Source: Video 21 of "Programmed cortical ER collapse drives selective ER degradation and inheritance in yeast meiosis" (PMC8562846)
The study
The authors film living diploid Saccharomyces cerevisiae (SK1 strain) going through meiosis and spore formation in sporulation medium, and test what controls the shape and position of the ER. In yeast, ER lies at the cell periphery (cortical) and around the nucleus (perinuclear).

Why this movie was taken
It tests the role of the actin cytoskeleton. Cells were treated with 200 µM latrunculin A, which prevents actin polymerization, at 4.5 h in meiosis; Video 20 is the matching vehicle (DMSO) control. Green is GFP-HDEL, marking the ER lumen; magenta is Htb1-mCherry, a histone marking chromatin; overlap looks white. Single panel, wide-field epifluorescence, at 30°C in a glass-bottom plate. One frame every 10 min for 12 h; the printed clock runs from 00:00 to 12:00 (hr:min). How clock zero relates to the moment of drug addition is not stated. Scale bar 2 µm.

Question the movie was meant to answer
How do the shape and position of the ER, and the chromatin, change over time in a meiotic cell when actin polymerization is blocked?

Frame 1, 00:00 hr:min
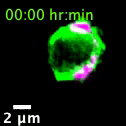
This is a diploid budding yeast cell in meiosis, when one nucleus divides twice and the four products are normally packaged into spores. Its ER is one continuous compartment, made up of the nuclear envelope and a cortical network tethered to the plasma membrane. GFP-HDEL fills its lumen, while Htb1-mCherry reports chromatin. Yeast nuclei divide inside an intact envelope on microtubule spindles, so chromosome segregation itself does not need actin filaments directly. In growing cells, actin cables and myosin carry ER into buds. The experiment asks whether actin also shapes or moves ER during meiosis, with latrunculin A sequestering monomers so that filaments are lost.

The cell already appears to be dividing its chromatin: two large masses lie far apart at the periphery, linked by a thin histone-positive strand. This fits an elongated anaphase nucleus, probably anaphase I, although one frame cannot exclude a later stage or a nucleus bent around an organelle. ER lumen is gathered into thick patches beside the chromatin and at the opposite side, joined by a thinner but unbroken rim. The interior is not empty: faint GFP-HDEL haze there is probably cortical ER above and below the focal plane, seen through a large vacuole that pushes ER and nucleus outward. So this cell still seems to carry ER over much of its surface. The vehicle-treated cell also gathers its ER into thick patches around meiosis I, so the patchiness need not reflect lost actin.

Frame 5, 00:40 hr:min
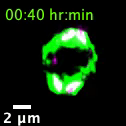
The cell has carried out its second chromatin segregation, and its cortical ER has begun to collapse at the same time. The strand between the first two masses has faded by 00:20. By 00:30 two roughly parallel histone-positive strands span the cell, as expected of two anaphase II nuclei. Four elongated masses now lie as two side-by-side pairs at opposite ends, supporting the earlier reading of anaphase I. Since each strand ran from end to end, each pair probably holds one product of each nucleus. The small histone signal midway between the ends is probably chromatin or nucleoplasm left in a thinning bridge. Microtubule spindles thus appear able to carry out this division under latrunculin.

The faint GFP-HDEL haze over the cell interior drops sharply by 00:30 and is gone by 00:40, while the densest ER at the two ends expands by more than half from 00:20. ER probably left the plasma membrane above and below the focal plane and drew in toward the dividing nuclei. The side rim is the last to go: GFP-HDEL remains along much of the flanks and has a gap on one side. Round dark spaces at 00:30 suggest that vacuoles or other organelles exclude ER from the interior.

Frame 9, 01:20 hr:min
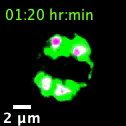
The ER completes most of its withdrawal from the cell periphery and gathers around the two ends that hold the meiotic products, so its collapse progresses under latrunculin. The densest ER more than doubles in area between 00:20 and 00:50 and then stays level, so most of the gathering is over within about half an hour of anaphase II onset. One flank loses most of its ER by 00:50, leaving only faint remnants. The opposite flank keeps a bridge between the two ER masses until about 01:10, and by 01:20 this is a thin, breaking strand. In untreated yeast, cortical ER and mitochondria leave the cortex around the transition between meiosis I and II [PMC6711709], and the vehicle-treated cell also leaves a strand on one flank. The stage and the incompleteness therefore look ordinary. Loss of plasma membrane tethers could let the ER retract without actin pulling it, but that is a guess.

The chromatin pairs merge into single masses from 00:50 to 01:10, then resolve into four by 01:20. Reseparation suggests close, overlapping nuclei rather than lasting fusion. The midway histone signal is gone by 00:50, as expected if the anaphase II bridge was resolved. Dense ER still joins the nuclei within each pair, so partitioning into separate spores is not evident.

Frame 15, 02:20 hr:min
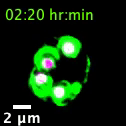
The cell is now packaging ER with each of its four nuclei, so partitioning proceeds under latrunculin. Within ten minutes of 01:20, the two shared ER masses become largely separate rounded domains, each around one chromatin mass. This abrupt change comes about an hour after anaphase II and fits prospore membranes closing and their contents rounding up. In other work, prospore membranes round up and close after anaphase II without needing actin filaments [PMC10890087]. That membrane is unlabelled here, so closure is inferred. The domains still touch, and blur hides whether any lumen remains continuous. The fourth is less regular, with a chromatin-free ER lobe that may lie inside or outside its spore.

From about 01:40 the ER begins to resolve into layers, clearest in one domain where a crescent separates from the rim around the nucleus. The young spore is probably re-forming a cortical ER distinct from its nuclear envelope, without needing actin filaments.

A broken ER strand persists on the mother cell's flank, apparently left outside the spores, as in the vehicle-treated cell. The four domains curve around a dark interior, probably the mother's vacuole.

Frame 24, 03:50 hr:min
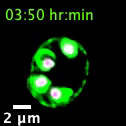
The ER is returning to the mother cell's periphery, reversing part of its earlier collapse. Patchy GFP-HDEL starts to spread between the nuclei-bearing domains and the cell edge by about 02:50. The old flank strand lengthens, and by 03:20 a thin, broken rim outlines most of the cell, changing little afterwards. Its position and patchiness suggest ER re-tethering to the plasma membrane, presumably without actin filaments.

The densest ER around the nuclei shrinks by over a quarter between 02:40 and 03:50 while the rim appears, which fits ER spreading outward, although gradual bleaching could add to the loss. The simplest source is ER packed between the domains but left outside the spores. Incompletely enclosed domains or growth of the leftover strand could also contribute. Patchy ER also appears at the mother's edge after the second division in untreated and vehicle-treated cells, so the return need not mean that latrunculin stopped the spores from closing.

Each nucleus still keeps a dense ER domain. These become more distinct, and the stray lobe joins the fourth by 03:40, but real enclosure needs a membrane marker. The dark interior persists and the rim survives. Vacuolar lysis, which normally destroys material left outside spores, comes several hours after the divisions [PMC6711709], so its absence now is not yet telling.

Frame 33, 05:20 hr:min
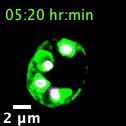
The mother cell's peripheral ER is becoming polarized: it builds up behind the nuclei and disappears beside the dark, probably vacuolar, interior. By 04:40, GFP-HDEL forms a more continuous rim on the nuclear side, with a faint meshwork reaching inward. On the opposite flank it thins from about 04:20, returns weakly around 05:00, and leaves a few specks by 05:20, so the rim was not stable all round. ER may be flowing or re-tethering toward the nuclear side, possibly as the vacuole squeezes the other flank, but wide-field focus or slight cell rotation could add to the asymmetry. Either way, ER outside the nuclear domains still remodels under latrunculin, over tens of minutes.

The four domains hold their places. One keeps its chromatin pressed to the inner edge of an ER shell around a dim, histone-poor space. This is most likely spore cytoplasm or a small organelle lying between the nuclear envelope and a separate ER layer near the spore's edge, because a spore of the vehicle-treated cell has the same plan: an ER ring around a dark space with an off-centre nucleus. The fourth nucleus's chromatin elongates from about 04:40. Neither change establishes spore maturation, and the persistent dark interior still gives no sign of vacuolar lysis.

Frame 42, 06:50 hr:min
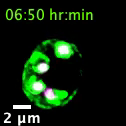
The ER stays polarized toward the nuclear side, and most change is now slow reshaping within the four domains. In the domain with the off-centre nucleus, the ER crescent separates further from the chromatin, and by about 06:00 the dim space between them opens at the side facing the cell edge. This supports a layer of cytoplasm or a small organelle between this ER and the nuclear envelope, but an opening shell means the spore's outer ER is not a complete ring in this view. The neighbouring domain gradually pushes out a rounded ER lobe, distinct by 06:20.

The fourth nucleus's chromatin becomes less covered by ER on its inward side from 05:40, while the ER remains massed beside it. The lumen of a single nuclear envelope may be too dim to show there, so this does not prove envelope loss.

The patchy rim extends around the gap between the first two domains by 06:50, while the vacuolar flank remains nearly ER-free. ER outside the domains and the dark interior persist about six hours after chromatin segregation, still with no sign of vacuolar lysis.

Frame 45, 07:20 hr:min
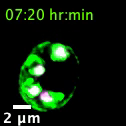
The ER is largely holding its arrangement, with slow local remodeling rather than net transport. In the third domain, the chromatin-free ER lobe becomes more sharply set off from the ER around the nucleus, with a narrow cleft between them by 07:20. Like its neighbour's crescent, this lobe may be ER separating from the nuclear envelope while staying connected at its base, though a small rotation could also reveal the cleft.

The mother's peripheral ER persists on the nuclear side as thin, layered strands. At the two edges of the vacuolar flank, its beaded remnants look thinner and smoother by 07:20, perhaps because the ER is pressed flat between the vacuole and plasma membrane, but the middle remains nearly bare.

All four nuclei keep compact chromatin, and the fourth still lies beside its ER mass, its inward side poorly covered. The persistent dark interior and outer ER again argue against vacuolar lysis. Without actin filaments, the cell can apparently maintain this uneven ER layout for hours.

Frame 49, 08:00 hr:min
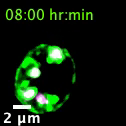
The mother's ER appears to extend back along the vacuolar flank. A thin strand reaches along it from beside the first nucleus from 07:30, and beaded GFP-HDEL spans most of the flank by 07:50. By 08:00 it has gathered into a thicker mid-flank patch, with a gap before the next remnant. ER may slide or re-tether along the plasma membrane and then pool locally without actin filaments. However, the whole cell has been sliding by about 1.5 µm since 06:30 after hours of near stillness, so a small roll or focus change could instead have brought strands into view. If the return is real, the flank can still accept ER, and the bias toward the nuclear side is not fixed.

The third nucleus's chromatin lengthens within a clearer ER shell, and its side lobe stays distinct. The fourth nucleus's chromatin narrows, and a dim cleft opens between it and its ER mass, with a small overlapping portion at the junction by 08:00. GFP-HDEL over the chromatin itself does not fall, so the cell gives no new evidence that this nuclear envelope is being lost; deformation or tilt would explain the change. The dark interior persists, still giving no sign of vacuolar lysis.

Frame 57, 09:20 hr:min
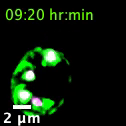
The vacuolar flank loses the ER it had just regained, so the mother's re-extension there was transient. The thin strand joining the first nucleus to the mid-flank patch breaks up by 08:30 to 08:40, and the patch then shrinks to a faint speck by 09:20, leaving about a tenth of the GFP-HDEL seen there at 08:00. Thicker remnants persist beside the fourth domain. The ER probably retracted or thinned where tethering was weak, without needing actin filaments, though the cell was still sliding until about 08:30 and a small roll or focal shift could also dim so thin a layer.

In the third domain, the side lobe broadens and joins the outer ER, forming a continuous crescent by 08:50 while the chromatin rounds up. This supports the earlier idea that the lobe stayed connected at its base. The second domain's crescent spreads farther along the cell edge by 09:20.

The fourth nucleus's chromatin stays elongated, about one and a half times as long as wide, and keeps touching its ER mass at one end. The nucleus is thus deformed or tilted but stable, which argues against progressive rupture. The dark interior persists, so vacuolar lysis remains unsupported.

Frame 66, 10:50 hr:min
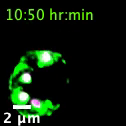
The ER keeps remodelling locally while the cell's overall layout holds. The clearest change is at the fourth domain, where the rounded ER mass beside the nucleus becomes lobed from about 09:50. By 10:20 it connects with the outer strands that had lain apart from it, and by 10:50 it forms one branched structure with a tail toward the vacuolar flank. The ER has probably fused with or slid against these remnants. Yet the four nuclei turn together by about 4° over the same period, and overlap in wide-field could mimic continuity. If the link is real, this ER is probably outside the fourth spore, or that spore is not closed.

The first domain flattens against the cell edge by 10:40, and its inner ER knob merges into a broader mass, perhaps pressed outward by the vacuole, or seen from a slightly different angle as the cell turns. The second nucleus keeps a small ER wedge, still separate from its outer crescent.

The fourth nucleus's overlap with ER fluctuates, but its chromatin stays condensed and elongated. The flank remains nearly bare apart from one faint speck, and nothing suggests vacuolar lysis.

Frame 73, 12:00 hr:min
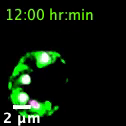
The ER keeps rearranging locally to the end of the movie, while the nuclei and the overall layout hold. Beside the second nucleus, the thin cortical strand breaks up and its GFP-HDEL gathers into a short patch from about 11:20. Toward the first domain, the rim instead becomes more continuous by 12:00. ER probably slides and pools along the plasma membrane without actin filaments.

At the fourth domain, the branched structure resolves into an inner lobe and an outer strand with a cleft between them. This weakens my earlier suggestion of fusion: the contact was transient or only overlap. The fourth nucleus's chromatin overlaps the ER more from about 11:40, probably by tilting.

Chromatin segregation, ER collapse and ER gathering around four nuclei all proceeded under latrunculin, as they do in the vehicle-treated cell. Remnant and returning peripheral ER occur there too. The clearest difference is in the spores: the vehicle-treated cell ends with ER rings around its nuclei and outer ER layers, one of them a complete outer ring around a dark space, whereas these nuclei have only crescents, lobes and patches. In other work, actin is dispensable for closing the prospore membrane but needed to lay down the spore wall [PMC10890087], so these spores may have closed and then failed to mature. Spore enclosure remains unproven, and the persistent dark interior gives no sign of vacuolar lysis.

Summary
In yeast meiosis, one nucleus divides twice on microtubule spindles inside an intact envelope. Prospore membranes then normally enclose the products with some of the ER. Here the ER began as thick peripheral patches, with faint ER above and below the focal plane, while the chromatin lay in two linked masses, probably anaphase I (00:00). Two histone-positive strands at 00:30 and four masses at 00:40 showed that the second division proceeded under latrunculin. Cortical ER collapsed with it: the haze over the interior vanished between 00:20 and 00:40, and the densest ER more than doubled in area by 00:50. By 01:20 the ER had gathered at the two nuclear pairs, leaving a breaking flank strand. By about 01:30 it had become four touching domains, one around each chromatin mass. From 02:50 to 03:20 a thin, patchy rim of ER returned around most of the cell. It then thinned beside the probable vacuole, appeared to re-extend there briefly (07:30–08:00, while the cell was sliding), and shrank again by 09:20. The nuclear domains slowly developed lobes and crescents until 12:00. Spore closure and vacuolar lysis were not demonstrated.

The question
With actin polymerization blocked, chromatin still segregates into four condensed masses that persist. Cortical ER still collapses at anaphase II and is then partitioned among the four nuclei (00:30–02:20). The vehicle-treated cell follows the same order: thick ER patches around meiosis I, loss of most cortical ER around anaphase II, a flank strand left behind, and patchy peripheral ER afterwards. The early patches, the leftover strand and the later rim are therefore not good evidence of a drug effect, and actin filaments appear dispensable for the collapse. What differs is the outcome inside the spores. The control's nuclei come to sit in ER rings with outer ER layers, while here the ER forms crescents and lobes around a large dark interior. This compares one wide-field cell with another. Without an actin marker, a plasma membrane marker or the timing of drug addition relative to the clock, it cannot show that all filaments were lost or that the late difference comes from the drug.

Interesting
1. Peripheral ER reappears after collapse (02:50–03:50). The source is probably ER left outside the spores, since prospore membranes can close without actin [PMC10890087] and untreated and vehicle-treated cells also show patchy ER at the mother's edge after the second division. I am fairly sure of the reappearance and unsure of its source. Photobleaching one nuclear domain alongside a prospore membrane marker would show whether its lumen connects to the rim.

2. The nuclear domains never mature into closed double layers. The second domain's ER shell opens by 06:00, and the fourth nucleus lies partly outside its ER mass (06:50, 08:00, 12:00). In the vehicle-treated cell, one spore forms a complete outer ER ring around an off-centre nucleus. Actin is needed for spore wall deposition [PMC10890087], so unwalled spores may be deformed by the vacuole, though tilt could explain part of this. My confidence is low to moderate. A prospore membrane marker plus a spore wall stain, with and without latrunculin, would test it.

3. The dark interior persists to 12:00, more than 11 hours after chromatin segregation, and the cell's outline shrinks by less than a tenth from its size at 04:00. Vacuolar lysis normally follows the divisions by several hours [PMC6711709] and compacts the ascus [PMC10890087], so it may be blocked or delayed here. I am only moderately confident, since the vacuole is unlabelled and the vehicle-treated cell shows no clear lysis either. A vacuolar membrane marker and a lumenal protease reporter would test this.

